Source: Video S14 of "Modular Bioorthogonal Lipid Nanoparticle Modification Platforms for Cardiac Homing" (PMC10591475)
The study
The authors build a two-part protein coat for lipid nanoparticles, joined by SpyCatcher/SpyTag coupling. One part anchors in the lipid membrane and carries GFP; the other carries mCherry, with or without CshA, a bacterial fibronectin-binding protein. They test where coated particles and control proteins go in living zebrafish.

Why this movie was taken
It is a control with free protein, no nanoparticles and no membrane anchor. A larva 2 days after fertilization received 2 nL of 30 µM protein in the duct of Cuvier. The protein is probably fusion 2 (CshA-mCherry-SpyTag), but could be fusion 3 (mCherry-SpyTag, no CshA). Red is mCherry; no green is visible in the frames supplied. Single panel, heart region, confocal microscope. Printed clock 0.00 to 30.30 s; scale bar 50 µm.

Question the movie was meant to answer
Where is the injected mCherry protein in and around the heart, and does its distribution change during filming?

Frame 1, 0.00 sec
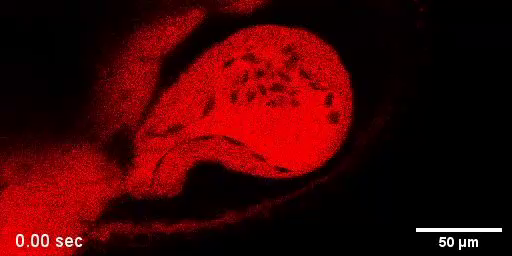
The heart of a two-day-old zebrafish larva is a looped tube: venous blood enters the atrium, crosses the atrioventricular canal and leaves through the ventricle and outflow tract, normally at two to three beats per second. Each chamber has a thin endocardium inside, contractile myocardium outside, and extracellular cardiac jelly between them. The experiment asks whether soluble mCherry protein simply circulates or also collects in these layers. If it carries CshA, fibronectin in the matrix could retain it.

At this moment, the protein fills the plasma of a rounded chamber, most likely the atrium or ventricle; one plane does not settle which. Blood cells, mostly erythrocytes by their number and 5–9 µm length, exclude the protein and appear as dark bodies gathered in one part of the lumen. Along the inner curve, a thin dark line with swellings is probably endocardium with its cell bodies. Beyond it lies a dimmer but clearly labelled layer, suggesting that protein has already reached the cardiac jelly or heart wall. The pericardial cavity remains dark, so little protein has leaked there. Next to the chamber's base lies a broad labelled region that may be tissue or a venous blood space, since at least one blurred, cell-sized dark body sits in it; the thin outer wall is faintly labelled too. The endocardium shows no bright coating, and one frame cannot distinguish binding from passive spread.

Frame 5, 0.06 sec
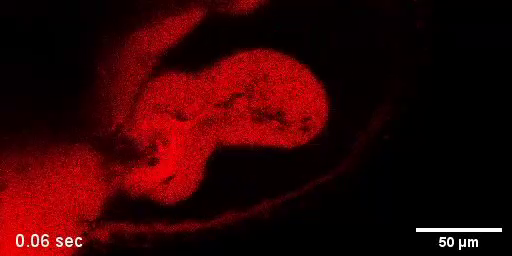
The chamber is contracting as a wave whose base is already reopening. Within 0.06 s the rounded part narrows from roughly 90 to 55 µm, the outline of the whole chamber loses about a quarter of its area and the free end pulls inward by about 14 µm, while the adjacent pericardial wall barely moves, so this is a heartbeat rather than drift of the larva.

The base, a narrow neck at 0.00 s, has widened and now holds bright plasma with a few dark cells in a bent passage, while the rounded part has lost its bright plasma. One step cannot tell whether this basal plasma is entering for the next filling or has been pushed back from the squeezed part, nor where the ejected blood went. Only short, dark streaks remain along the chamber's midline, most likely squeezed blood cells and endocardial surfaces brought close together.

Around them lies a thick layer with the dimmer protein signal. This supports protein already being within the cardiac jelly or wall: in embryonic hearts, a thick jelly layer lets modest muscle shortening nearly close the lumen (PMC6463132). An optical plane grazing the moving wall could exaggerate that thickness. The layer's persistence shows access, not fibronectin binding.

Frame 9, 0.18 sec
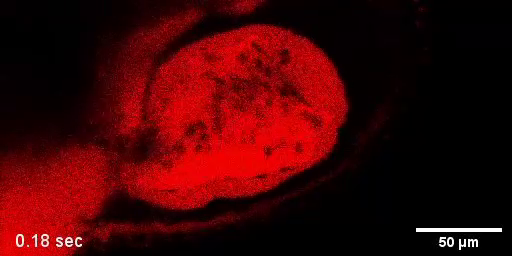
The chamber is relaxing and refilling from base to free end, and after 0.12 s it is already larger than in the opening frame. At 0.12 s the base bulges outward, first on the side facing the body, while the free end is still retracting by another 6 µm. By 0.18 s the opposite side has filled out most of its notch and the free end has sprung forward by about 17 µm. Elastic recoil of muscle and stretched cardiac jelly, plus inflow, probably drives this; in other embryonic hearts, elastic jelly is thought to power refilling (PMC6463132).

The brightest plasma expands from the basal passage along the late-opening side, and dark blood cells reappear singly and in clusters across the lumen. Filling that starts at the base makes an inlet there (the atrioventricular canal, or venous inlet if this is the atrium) likelier than an outflow.

On the late-opening side, thin dark streaks, probably endocardium, again separate bright plasma from a dimmer outer layer now only about 10 µm thick. Thinning as the lumen widens fits deformable jelly being stretched, though plane shifts contribute. The pericardial cavity narrows without brightening. Nothing indicates new protein binding; plasma is simply being redistributed.

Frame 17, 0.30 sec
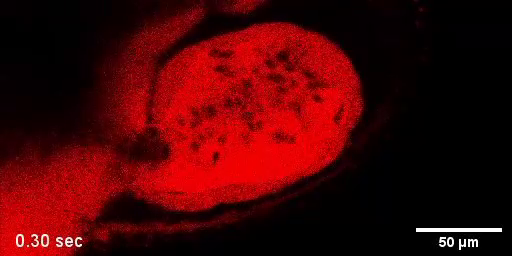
The chamber is still filling, but more slowly, and is nearing the end of diastole. Its free end advances about 6 µm in the first 0.06 s and only about 3 µm in the next, and part of that is the whole chamber shifting away from the inner curve. The outline grows by about 7% and then 2%, so a fast filling phase is giving way to a slow one.

Blood flow slows too. The cells first spread into a scattered population, then almost stop: between 0.24 and 0.30 s most recognisable cells move only about 1 µm, including those near the inflowing plasma. Inflow pressure and wall recoil are probably nearing balance before the next contraction.

Bright plasma reaches further toward the free end. A dark elongated body there keeps pace with the wall at the boundary with the dimmer rim, so it may be an endocardial cell rather than a blood cell. The dimmer layer persists, and the pericardial cavity stays dark as the chamber presses into it. No new coating or leakage appears.

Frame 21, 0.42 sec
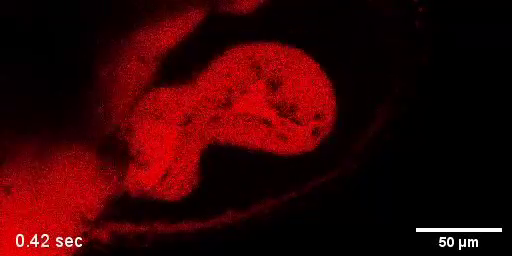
The chamber has begun its next contraction, one beat after the squeeze at 0.06 s. That gives a period of about 0.36 s, or nearly three beats per second, within the 0.06 s sampling.

Contraction is not simultaneous. By 0.36 s the side that opened last has already indented near the base, while the free end is still full and the brightest plasma has shifted toward it. By 0.42 s the notch has deepened by roughly 20 µm, the free end has retracted about 15 µm, and a basal lobe has widened with bright plasma. This fits excitation spreading from base to free end, though the lobe could be an outflow, backflow through an immature valve, or a neighbouring segment entering the plane, so inlet is less secure than I suggested.

The dimmer layer thickens first where the wall indents, then around the narrowed distal lumen with its remaining blood cells, strengthening the case for labelled, deformable jelly. The widened pericardial cavity stays dark.

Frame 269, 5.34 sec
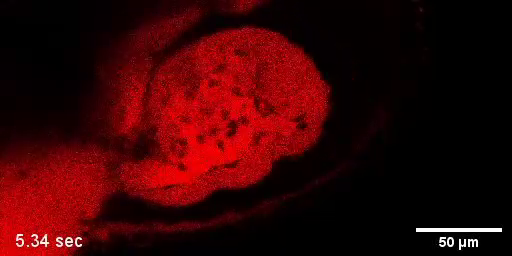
The heart has kept a regular rhythm through about 13 more beats, at close to 0.37 s each; early-filling shapes match at 4.98 and 5.34 s. Filming causes no pause or irregular beat, though without a recording before injection the protein's own effect cannot be judged.

The beat before this frame clarifies flow. The basal part narrows first, pushing bright plasma toward the free end. The free end then empties, and the base reopens with bright plasma while the distal lumen is still squeezed. This favours a basal inlet, with the exit probably out of plane, and makes the basal plasma likely early refilling, although some backflow remains possible.

The dimmer layer remains labelled, without a brighter endocardial coating, and the pericardial cavity stays dark. At a matched squeezed phase the layer over the free end is about 4% dimmer than at the start, and neighbouring tissue and the thin outer wall about 7–11%. Incoming plasma looks equally bright, but it is near the display's ceiling, which would hide a small loss. Bleaching of slowly exchanging protein could explain the dimming, but it does not demonstrate CshA binding.

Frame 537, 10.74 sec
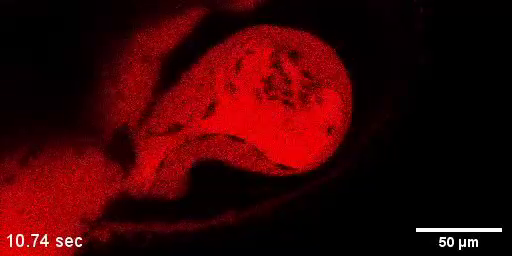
The heart keeps beating with the same geometry and almost the same rhythm. Early filling at 10.50 s matches 5.34 s almost exactly, which fits about 14 beats of roughly 0.37 s, so conduction and contraction remain orderly.

The chamber is now in early contraction. Its base has closed to a narrow neck, while the free end is still round and distended with bright plasma and crowded blood cells. One beat earlier, this same shape emptied distally within 0.06 s, supporting a wave from inlet to free end. Such a sweep probably drives blood onward while the immature valve is still leaky.

The dimmer layer is about 15 µm thick along the indented side but thin around the bulging distal lumen, with a dark, probably endocardial, line between it and the plasma. Labelled jelly deforming locally explains this well. At a matched squeezed phase the layer over the free end is now about 13% dimmer than at the start, clearly more than five seconds ago, while plasma entering with each beat stays bright. This fits bleaching of protein that the blood replaces only slowly. The endocardium has no bright coating and the pericardial cavity is dark, so no accumulation or leakage is evident.

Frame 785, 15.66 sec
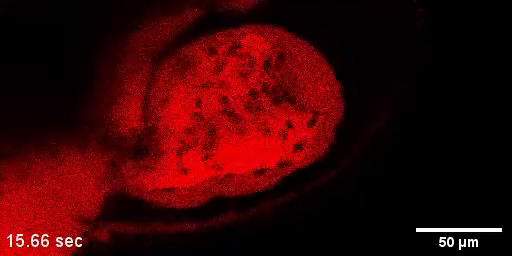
The heart is repeating the same beat: early filling here matches 15.30 s, and the 5.16 s since the matched phase at 10.50 s holds about 14 beats. The period is now about 0.367 s against 0.372 s in the first five seconds, so pacing has quickened only very slightly.

The latest beat shows that relaxation, like contraction, travels from base to free end. By 15.54 s the base is reopening with mostly cell-poor plasma while the distal lumen is nearly empty. By 15.60 s a cluster of blood cells has appeared in the base, although only a thin slit remains distally. Two dark bodies in that slit lie where a similar pair lay at 0.12 s, so they are probably attached endocardial cells rather than trapped blood cells. The cells in the base probably arrived through the basal inlet, though out-of-plane backflow remains possible. By 15.66 s blood has spread into the distal lumen.

The dim distal cap is about 35–45 µm thick when squeezed, probably too much for jelly alone, so part of it is likely wall cut obliquely. It thins as filling proceeds. At matched phase the cap is about 19% dimmer than at the start. The endocardial boundary has no bright coating and the pericardial cavity stays dark, so the protein's location, though not its brightness in the wall, appears steady.

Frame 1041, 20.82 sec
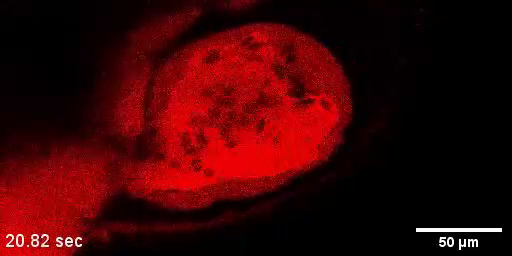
The heart is still beating regularly: early-filling shapes match at 20.40 and 20.76 s, about 0.36 s per beat. As the base begins to contract between 20.52 and 20.58 s, cells near it are swept roughly 7–10 µm toward the free end while those in the distal half move only about 3 µm, so the contraction wave pushes blood ahead of it before the free end narrows.

A compact dark mass about 15 µm across appears in the base as it reopens at 20.34 and 20.70 s, while the distal lumen is squeezed. It joins the fixed dark junction beside the base and returned in the same place at 0.84, 5.28 and 10.44 s, whereas the blood cells around it are arranged differently in each beat. A tissue fold at the inlet, perhaps immature valve tissue, therefore explains it better than a packet of blood cells; a few cells may cling to its edge.

Once filled, the lumen holds a cell-poor stream along the late-opening side, beside crowded cells. The stream's extra brightness probably means fewer cells displacing labelled plasma, not locally concentrated protein.

The dim layer remains labelled but is about 23% dimmer than at the start at matched phase, and the thin outer wall has lost a similar share, whereas plasma stays bright. Bleaching of slowly replaced protein fits this. With no endocardial coating and a dark pericardial cavity, net retention or leakage is still not evident.

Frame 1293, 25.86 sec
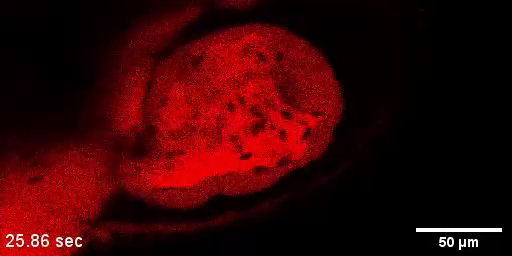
The heart is still beating steadily, at about 0.363 s per beat over the last five seconds: early-filling shapes match at 25.50 and 25.86 s, and about 14 beats fit since the matched phase at 20.76 s. The wave still closes the base first, then the free end, and the base refills before the distal lumen opens.

At 25.44 and 25.80 s the base holds separate, cell-sized dark bodies rather than a compact mass. These views fall about 0.03 s later in the beat than the one at 20.70 s, so blood cells have probably entered past the junction fold, which was still visible at the earlier phase between 21 and 22 s. Two or three dark bodies occupy nearly the same place in the distal slit on successive squeezes, which again marks them as probably attached endocardial cells.

A single elongated, cell-sized dark body lies in the labelled region beside the base, as others did at 0.42, 9.54 and 17.34 s. If these are blood cells, the region is at least partly a blood space, perhaps venous inflow, making the atrium likelier.

The dim wall layer persists, with no endocardial coating and a dark pericardial cavity. It has lost roughly a quarter of its brightness since the start while the region beside the base has lost under a tenth, as expected if flowing blood renews that region but not the wall.

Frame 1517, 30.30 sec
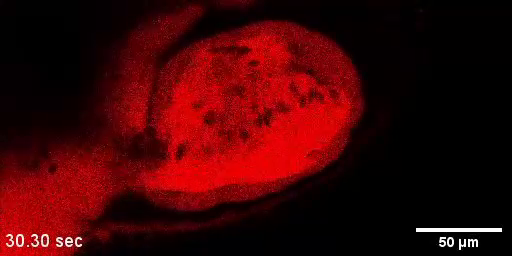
The heart ends the recording slightly faster than it started: 12 beats of 0.36 s fit between matching early-filling shapes at 25.86 and 30.18 s, against about 0.372 s per beat in the first five seconds, a rise of about 3%. Mild warming or recovery from handling could cause this; nothing here reports which. The chamber is again nearly full before its next contraction.

This last filling seems to bring blood in two parts. Cells enter the reopening base first and line the late-opening side at 30.18 s. By 30.24 s cell-poor plasma occupies that side and the cells form a band across mid-lumen, where they shift only about 3–6 µm by 30.30 s. Low-inertia flow probably limits mixing, although a plane shift could contribute.

Beside the base, cell-sized dark bodies appear in different places from beat to beat, and one stays nearly put as filling slows. This strengthens the case for a venous blood space feeding an atrium.

Over 30 s, the protein stays in plasma and, more dimly, the wall, which has lost about 30% of its brightness. Without an endocardial coating or pericardial leakage, the movie shows access with slow replacement in the wall, not demonstrable CshA binding.

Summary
A looped embryonic heart moves blood by squeezing a thin muscular wall around cardiac jelly and endocardium. Here one chamber, probably the atrium, beats about 83 times in 30.30 s without a pause, and its period shortens gradually from about 0.372 to 0.360 s, a 3% rise in rate of unknown cause.

In each beat, the base narrows first and blood shifts toward the free end, which then empties (0.36–0.42 s, 10.74 s). The free end follows the base by about 0.07 s over roughly 65 µm, both in contraction and in relaxation, so the base reopens while the distal lumen is still squeezed (15.54–15.66 s). Filling is fast, then slow, and blood cells nearly stop around 0.30 s. A dark fold at the base recurs at the same phase of the beat (5.28, 10.44, 20.70 s) and is probably inlet tissue. Cell-sized bodies also appear in the labelled region beside the base throughout. Together these favour a basal venous inlet, but the outlet is never seen.

mCherry protein fills the plasma and outlines unlabelled blood cells. It also labels a dimmer layer outside the endocardial line, probably cardiac jelly plus wall cut obliquely, which thickens as the chamber contracts. That layer loses about 30% of its brightness in 30 s, the region beside the base only about 9%.

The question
The protein is mainly in circulating plasma, and more dimly in the wall layer, in the probable venous space beside the base and in nearby tissue. The pericardial cavity stays dark, and no bright endocardial coating appears; a particle movie from the same study shows what a coating looks like, a thin bright line along the chamber wall. Plasma moves with every beat, but the protein reaches no visibly new compartment in 30 s.

The movie answers location and short-term change partly. The 0.00 s frame shows wall labelling already present; 0.30 and 30.30 s, near matched filling, show the same compartments with a dimmer wall; 5.34 and 20.82 s agree. It cannot show whether CshA binds fibronectin, because the fusion is uncertain, entry was not filmed, and there is no fibronectin label or intensity calibration. The study's other free-protein heart movie looks alike: its wall is labelled too and dims by about a quarter while its plasma dims by about a tenth.

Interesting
1. The wall layer dims while plasma stays bright (0.30 versus 30.30 s). Bleached protein there may exchange slowly with plasma, through trapping or binding. Confidence in the dimming is high: plasma here is close to the display's ceiling, but the other free-protein movie, which is not, shows the same difference. Confidence in the cause is low. FRAP of wall and plasma, with and without CshA, would test it.

2. Protein apparently crosses the endocardium yet does not visibly reach the pericardial cavity. The myocardium may be the tighter barrier; unlabelled muscle would itself merge with the dark cavity. The other free-protein movie has a weak pericardial signal, so this barrier may differ between larvae or proteins. Confidence is moderate. Imaging labelled endocardium and myocardium with inert fluorescent tracers of several sizes would test it.

3. A cell-poor plasma stream repeatedly lies along one side of the filled chamber (0.30, 20.82, 30.30 s). Cells and plasma may enter unevenly and mix little. Confidence is high that the pattern recurs, but low on its cause, since a plane shift could contribute. Fast volumetric imaging with labelled erythrocytes and chamber markers would test this and identify inlet and outlet.

